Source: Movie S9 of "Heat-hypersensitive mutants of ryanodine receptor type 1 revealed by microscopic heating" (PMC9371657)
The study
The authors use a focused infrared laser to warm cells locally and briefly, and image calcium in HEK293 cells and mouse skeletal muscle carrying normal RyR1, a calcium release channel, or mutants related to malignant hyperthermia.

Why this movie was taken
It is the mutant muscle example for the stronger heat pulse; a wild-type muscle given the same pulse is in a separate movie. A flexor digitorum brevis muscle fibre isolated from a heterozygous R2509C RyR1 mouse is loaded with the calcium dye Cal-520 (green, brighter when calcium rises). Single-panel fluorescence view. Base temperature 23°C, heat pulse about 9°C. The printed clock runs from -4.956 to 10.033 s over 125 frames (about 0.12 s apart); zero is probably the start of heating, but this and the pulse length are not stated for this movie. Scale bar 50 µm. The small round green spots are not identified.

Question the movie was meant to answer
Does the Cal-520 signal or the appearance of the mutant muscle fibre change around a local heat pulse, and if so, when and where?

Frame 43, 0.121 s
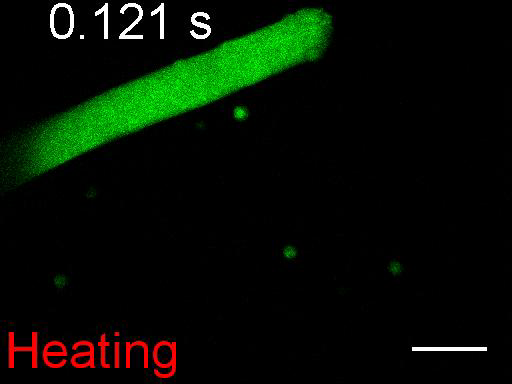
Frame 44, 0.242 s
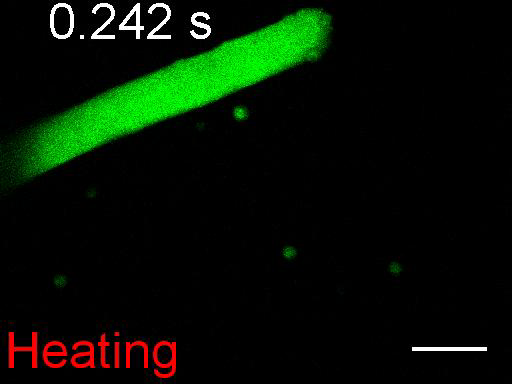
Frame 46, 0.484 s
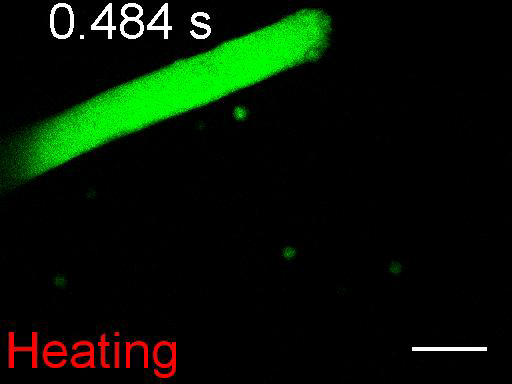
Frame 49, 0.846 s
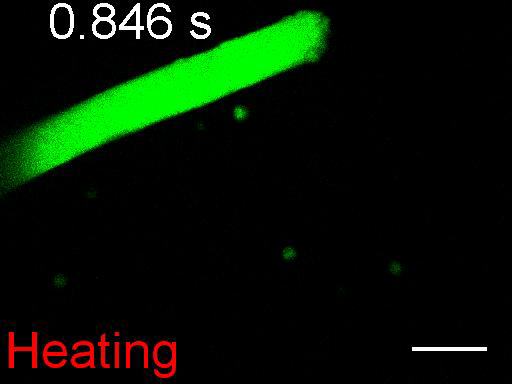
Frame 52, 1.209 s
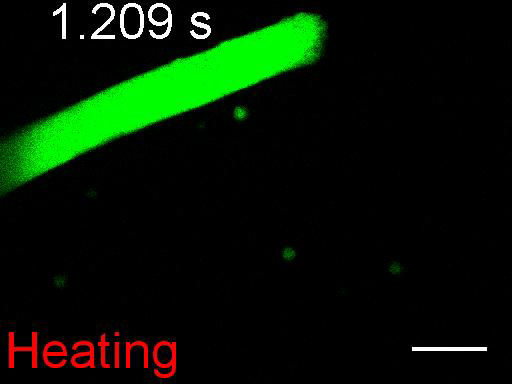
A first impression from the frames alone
Calcium builds for seconds but begins a steep fall within about a quarter second of heating ending. Seen: at the fading end Cal-520 climbs from 0.121 s to about 4.7 s, with shrinking steps. From 5.319 s it loses a large part of that gain in a few 0.12 s frames, then enters a slow tail. The nearby spot's dimming had already reached about a tenth by 0.242-0.484 s, so temperature probably neared its plateau long before calcium did. Established: with a fixed leak and linear pumping and buffering, rise and initial fall should have similar time constants. Cooling should slow SERCA and brighten the dye, so the fast fall is more striking. Inference: the RyR1 leak may keep growing at constant temperature, through calcium-induced opening or slow channel gating, and close quickly on cooling. Progressive buffer filling is another option. The main confound is that this end may move into focus during heating and out again afterwards.

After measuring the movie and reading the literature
Slow rise, fast fall partly fibre movement
In one heated mutant muscle fibre the dim end brightens slowly and darkens abruptly, but its extreme size fits contraction moving that end through focus better than calcium alone, and a milder slow-rise, faster-fall of calcium is already plotted in the paper.

The observation is real, in one fibre and one pulse. At the fading left end, fluorescence climbs with shrinking steps for over four seconds of heating and loses more than half its gain between frames 85 and 86, then tails off.

What cannot be shown here comes first: the end's height relative to the focal plane was not recorded, and there is no reference dye. Movement through focus is therefore an inference.

The evidence favours it. The end brightens 13-15-fold; cell-centre regions in the paper reach at most about 2.9-fold. A uniform calcium rise should multiply every unsaturated stretch equally. It does at first, so the early rise is calcium. By 0.97 s and again after heating, the last columns exceed their unsaturated neighbours by up to twofold. Letting the resting brightness profile slide along the fibre cuts the misfit from 28 to 9 grey levels at 5.32 s, with a gain of only 1.3. The opposite tip springs back 8 of 9 px in the frame of the drop. A wild-type fibre (1 of 1 at 9 degC) shows slow-on, faster-off tip brightness while its interior dims.

Three results go against a simple version. The fitted slide lags the tip by over half a second, the model still misfits, and a true calcium gradient remains possible.

A milder asymmetry survives without saturation in the one other mutant muscle movie, at 3.5 degC: half-rise 1.05 s, half-fall 0.55 s. Assuming 2-8% thermal dimming of the dye shrinks it to between 0.85/0.53 and 0.58/0.46 s. The paper already plots this shape at 23 degC in Figs 6B and S9D, undiscussed. At 36.5 degC it is less marked, and HEK cells carrying the matching mutant dim during heating and rise on recooling.

The proposed leak that keeps growing at fixed temperature and shuts on cooling is not supported. Temperature creeps; with contraction blocked and 15 s heating, mean calcium peaks early and sags; 2 clearly separable cells of 15 decline after about 2 s in Fig. S9D. For it, most cells keep rising through 5 s, and a linear mirror test fails in raw sm07 data, though that test ignores quenching and temperature creep. Slow buffers are unmeasured.

Verdict: a correctly seen trace whose extreme form is probably contraction and focus, over an ordinary calcium time course already in the paper. Unsaturated recordings of contraction-blocked fibres with a simultaneous thermometer would decide the rest.

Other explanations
1. Leak grows at constant temperature and shuts on cooling (about 0.15 as main cause of the residual). For: sm07 fails a constant-parameter linear mirror test, 0.155 observed against 0.198 predicted at 0.48 s; most Fig. S9D and 6B cells keep rising through 5 s. Against: the test assumes a clean temperature step and no quenching; in Fig. S11B (15 s, BTS, mean of n=8) calcium peaks after about 2-3 s and sags; 2 clearly separable cells of 15 in Fig. S9D peak near 2 s and decline. Untested here: RyR1 block, SERCA block, varied pulse length.
2. Slow buffers such as parvalbumin (about 0.3 as contributor). For: slow tail, sm07 off-component about 6 s. Against: constant linear buffers predict mirror-image kinetics; none measured.
3. Temperature not a clean step (about 0.5 as contributor). For: creep in Fig. 1C and about a second or more to plateau in Fig. S11B. Against: cooling has a tail too, so it cannot alone make the fall faster.
4. Real calcium gradient along the fibre (about 0.15 as main cause of the end's excess). For: fits unequal F/F0. Against: F/F0 was uniform early and sm07 is near-uniform along its length.
5. Display saturation: hides the middle's plateau; cannot make the dim end's drop, maximum 239-242 at x=2-5.
6. Whole-field focus drift: spots recover over seconds, not one frame.
7. Repeated frames: none (minimum frame difference 0.98).

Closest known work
PMC9371657 (opened): nearest; same preparation, and Figs 6B and S9D already plot slow rise/faster fall; differs in using central ROIs and not analysing kinetics. Left as new: only the numbers from 1 fibre (sm07) and the demonstration that this fibre's dim end is unsafe to read as calcium.
PMC10464929 (opened, passages): the group's review of heat-induced calcium release; no on/off kinetics in passages read.
PMC10591409 (opened, passages): heat causes reversible sarcomere shortening in relaxing solution; supports movement without a calcium rise; no mutant fibres.
PMC8624975, PMC5131563 (search results only): muscle calcium buffer/pump models; relevant to rival 2.

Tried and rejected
Out-of-fibre halo as unsaturated proxy: only 0.4-2 grey levels beyond 8 px, too dim. First sm06-sm08 brightness measurements used a label mask that removed most fibre pixels; discarded, redone on 10,000-15,000 interior pixels. The saturated plateau cannot be recovered. Half-width as contraction measure is biased by clipping. Tip positions are threshold estimates, biased by dimming in sm08. My earlier statement that several S9D cells decline is corrected to 2 clearly separable ones. Tip displacement as a direct predictor of the end's brightness failed.

